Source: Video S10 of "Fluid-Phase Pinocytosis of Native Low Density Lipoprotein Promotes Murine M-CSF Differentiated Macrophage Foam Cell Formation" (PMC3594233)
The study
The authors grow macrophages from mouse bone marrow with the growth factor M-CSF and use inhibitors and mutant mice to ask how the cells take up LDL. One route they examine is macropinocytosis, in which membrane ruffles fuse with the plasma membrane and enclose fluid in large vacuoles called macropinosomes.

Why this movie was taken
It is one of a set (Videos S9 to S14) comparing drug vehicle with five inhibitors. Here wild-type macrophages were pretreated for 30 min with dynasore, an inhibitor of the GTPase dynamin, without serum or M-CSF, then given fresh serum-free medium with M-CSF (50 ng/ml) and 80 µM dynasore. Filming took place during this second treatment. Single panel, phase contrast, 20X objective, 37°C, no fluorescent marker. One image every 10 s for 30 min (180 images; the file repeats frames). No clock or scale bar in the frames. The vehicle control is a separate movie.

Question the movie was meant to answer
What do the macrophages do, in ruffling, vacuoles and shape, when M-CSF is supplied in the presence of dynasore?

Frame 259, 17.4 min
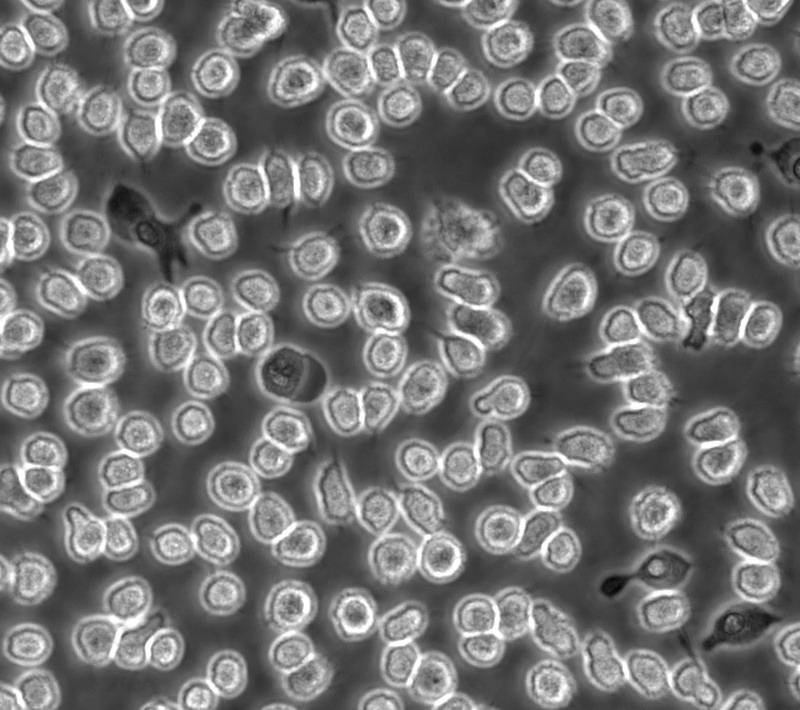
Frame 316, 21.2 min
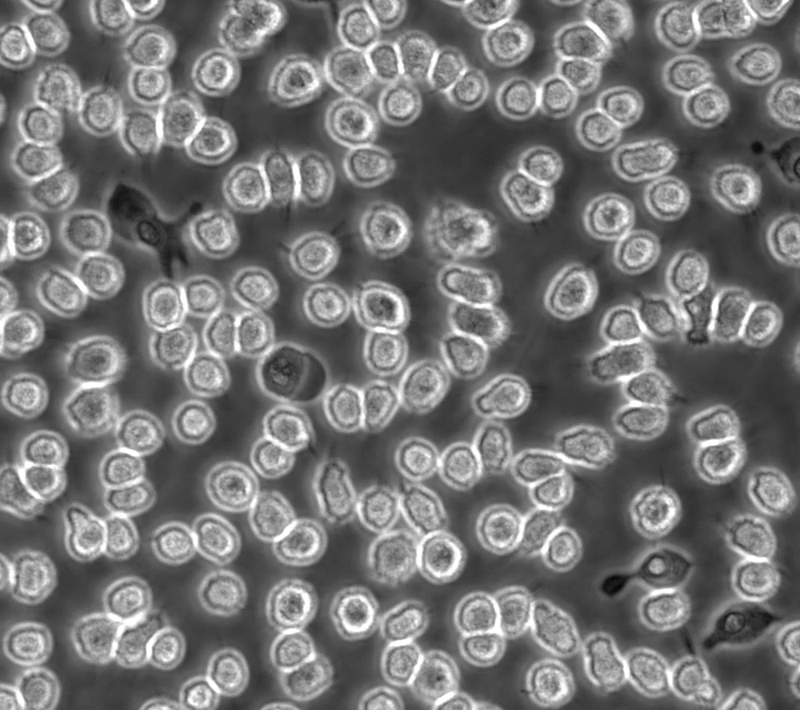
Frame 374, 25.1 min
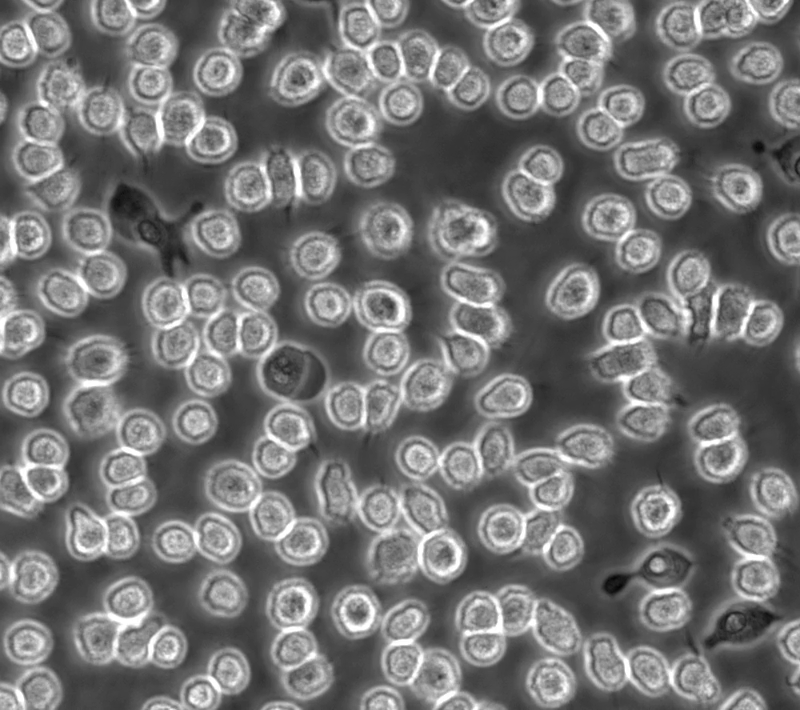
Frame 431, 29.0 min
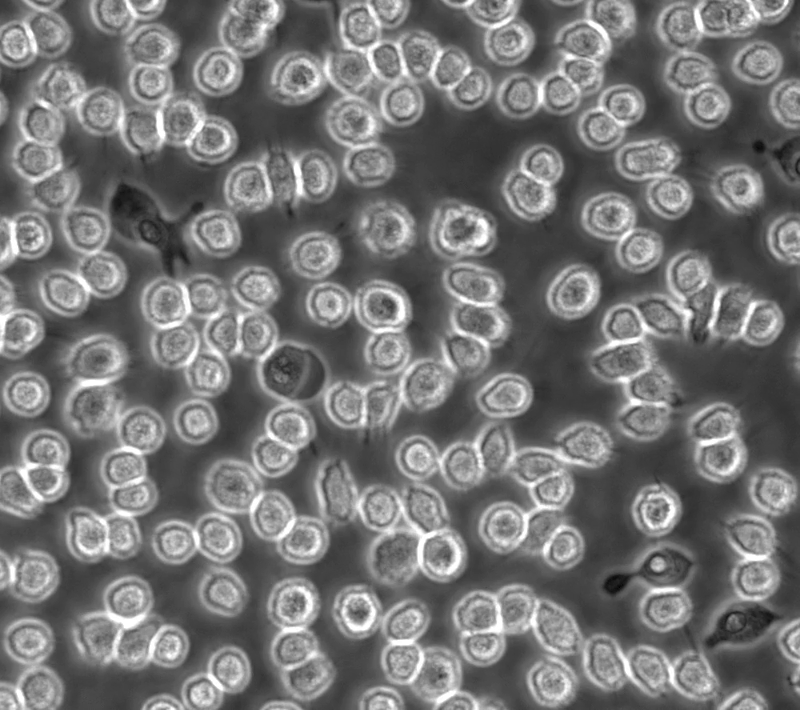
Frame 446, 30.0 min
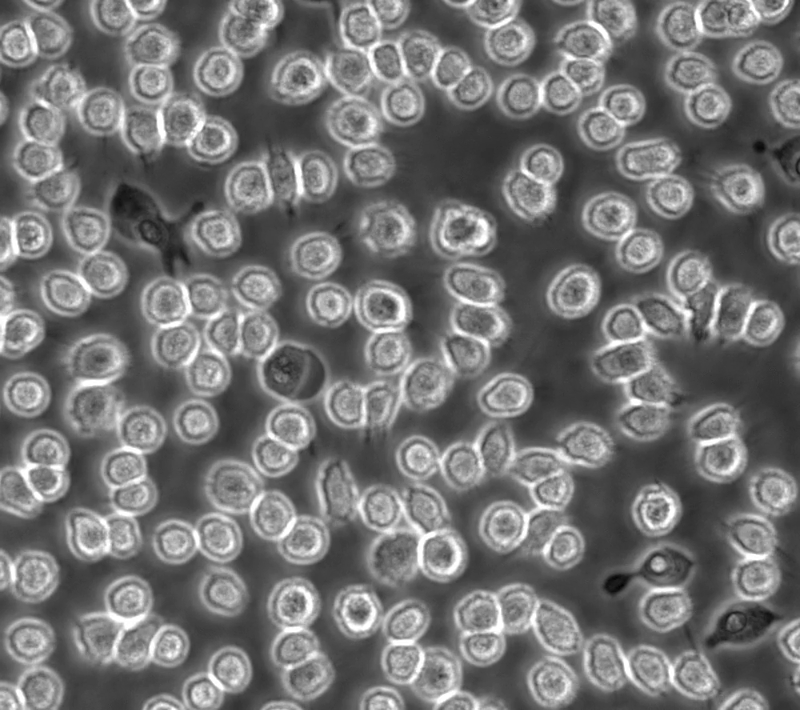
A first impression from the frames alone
Staggered late switch of single round cells from bright and smooth to grey and frayed. Seen: a minority lose their bright halo and clean rim one after another from about 19-24 min, and their borders become frayed or lobed, while touching neighbours stay bright. Different onsets within one focal plane argue against a global focus change. Inference: this could be escape from the drug with late M-CSF spreading, or swelling and permeabilisation. The two readings have opposite meanings for the inhibitor experiment, and the movie ends before the outcome is known.

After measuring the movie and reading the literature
A few drugged round macrophages flatten and grey
In a 30-minute film of macrophages rounded under the drug dynasore, four of 127 measured cells or sites gradually turned greyer, three of the four also wider, while most others stayed bright; slow flattening is slightly favoured over swelling before death, but phase contrast cannot tell them apart.

No test available here can tell living flattening from swelling before death, and no control movie contains a comparable field. Those limits come first.

Under dynasore the macrophages are already rounded at the first image, whereas in the vehicle, bafilomycin, Rac-inhibitor and dynamin-peptide movies they are spread or elongated. The first reader saw a few round cells turn grey late.

The greying exists, but as a graded change. Of 127 sites measured after drift correction, the four named cells rank first, second, fourth and fifth for late darkening; three of them also widen. Using one rule for all sites, four darken by at least 15 grey levels and widen late, against one earlier, and that one is the cell near the left edge starting ahead of time. Against this, the whole field dims slightly late, darkening is a continuous distribution, and only the cluster cell and the large oval cell stand clear. On a coarser map, earlier shape changes gave signals as strong as three of the four. The large oval keeps a clean ring and is not frayed, and the cell beside the formerly ragged one barely widens. Fitted onsets are about 12 min for one and 18-19 min for three, so an orderly one-by-one sequence is not supported. Focus drift is mild and even and does not select single cells.

For the three that widen, I slightly favour slow flattening of living cells (45%). Greying takes 10-18 minutes with no one-minute fall above 6 levels, and the cluster cell's margin keeps changing to the end. Swelling before death is 25%: it too predicts wider, greyer cells, and the oval's smooth growth suits it. The tail of ordinary shape change with general dimming is 25%. I had hoped that changing internal texture would show the cells were alive. It falls in two cells but not the oval, and follows image contrast across all cells, so it is weak evidence. Escape from the drug and a role for M-CSF are untested.

In the parts searched, the paper reports blocked macropinocytosis only. Figure 7B is this field's start, and Table 3 gives inhibition values without viability or shape. The nearest paper opened, a review of dynasore, already records blocked ruffling, altered shape and reversibility. What remains new is a late minority response in one movie, too few cells and too ambiguous to carry weight.

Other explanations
1. Swelling, early oncosis or permeabilisation, about 25%. For: D grows smoothly and nearly isotropically; halo weakens in A-C; a swollen dark sphere is present from the start. Against: no abrupt brightness loss, nuclear unveiling or large blister. Slow swelling before rupture is not excluded.
2. The tail of ordinary shape change, with slight general dimming and focus change, about 25%. For: continuous distribution, 14 sites fall 10 levels or more late, field median falls, early sites of similar strength on the coarse map, C not widening, the formerly ragged cell rounding and brightening at the same time. Against: darkening-plus-widening of 15 levels/2 px is 4 late against 1 early, and B and D are outliers. The counts are small.
3. Purely global defocus, about 5%: tile sharpness is nearly constant and neighbours stay crisp.

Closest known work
Nearest: PMC4396812 (opened, keyword passages), a review stating that dynasore blocks ruffling, destabilises F-actin and changes cell shape independently of dynamin, and is reversible. Same: loss of ruffles and changed shape under the drug. Left as new: only that 3-4 of 127 sites later grey, three of them widening, under continued drug, in one movie.
PMC4138991 (opened, passages): dynasore loses activity with serum or albumin; no general LDH toxicity in HeLa at 8 h, toxicity at 72 h. Different cells; this movie is serum-free.
PMC3242776 (opened, passages): 80 µM dynasore in HeLa cells and human macrophages, LDL uptake and cholesterol traffic; no time-lapse shape change in passages read.
PMC2808331 (opened, passages): dynasore in mouse peritoneal macrophages, reversible after 20 min, trypan blue used; no late greying found in passages read.
PMC10657445 (abstract only): swelling before membrane permeabilisation; relevant to the death rival.

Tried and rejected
Fixed-threshold outline radius failed, leaving 40-60% of rays open in touching cells; steepest-fall radius replaced it and is noisy (late change, 5th-95th percentile, -5.75 to +3.5 px). First automatic measurement mislocated some grey cells; the named ones were then centred by hand, which favours them slightly. Frame-to-frame intensity activity did not separate grey from bright cells. Texture mobility was demoted after it proved contrast-dependent. Candidates E and F showed no convincing switch. One unnamed site, 139 (205,293), darkened and widened as much as A (-19, +3.25 px) but lies among touching cells and was not tracked by eye. Other late dark sites viewed were mostly displaced edges or retracting processes. Literature searches found no matching single-cell report.

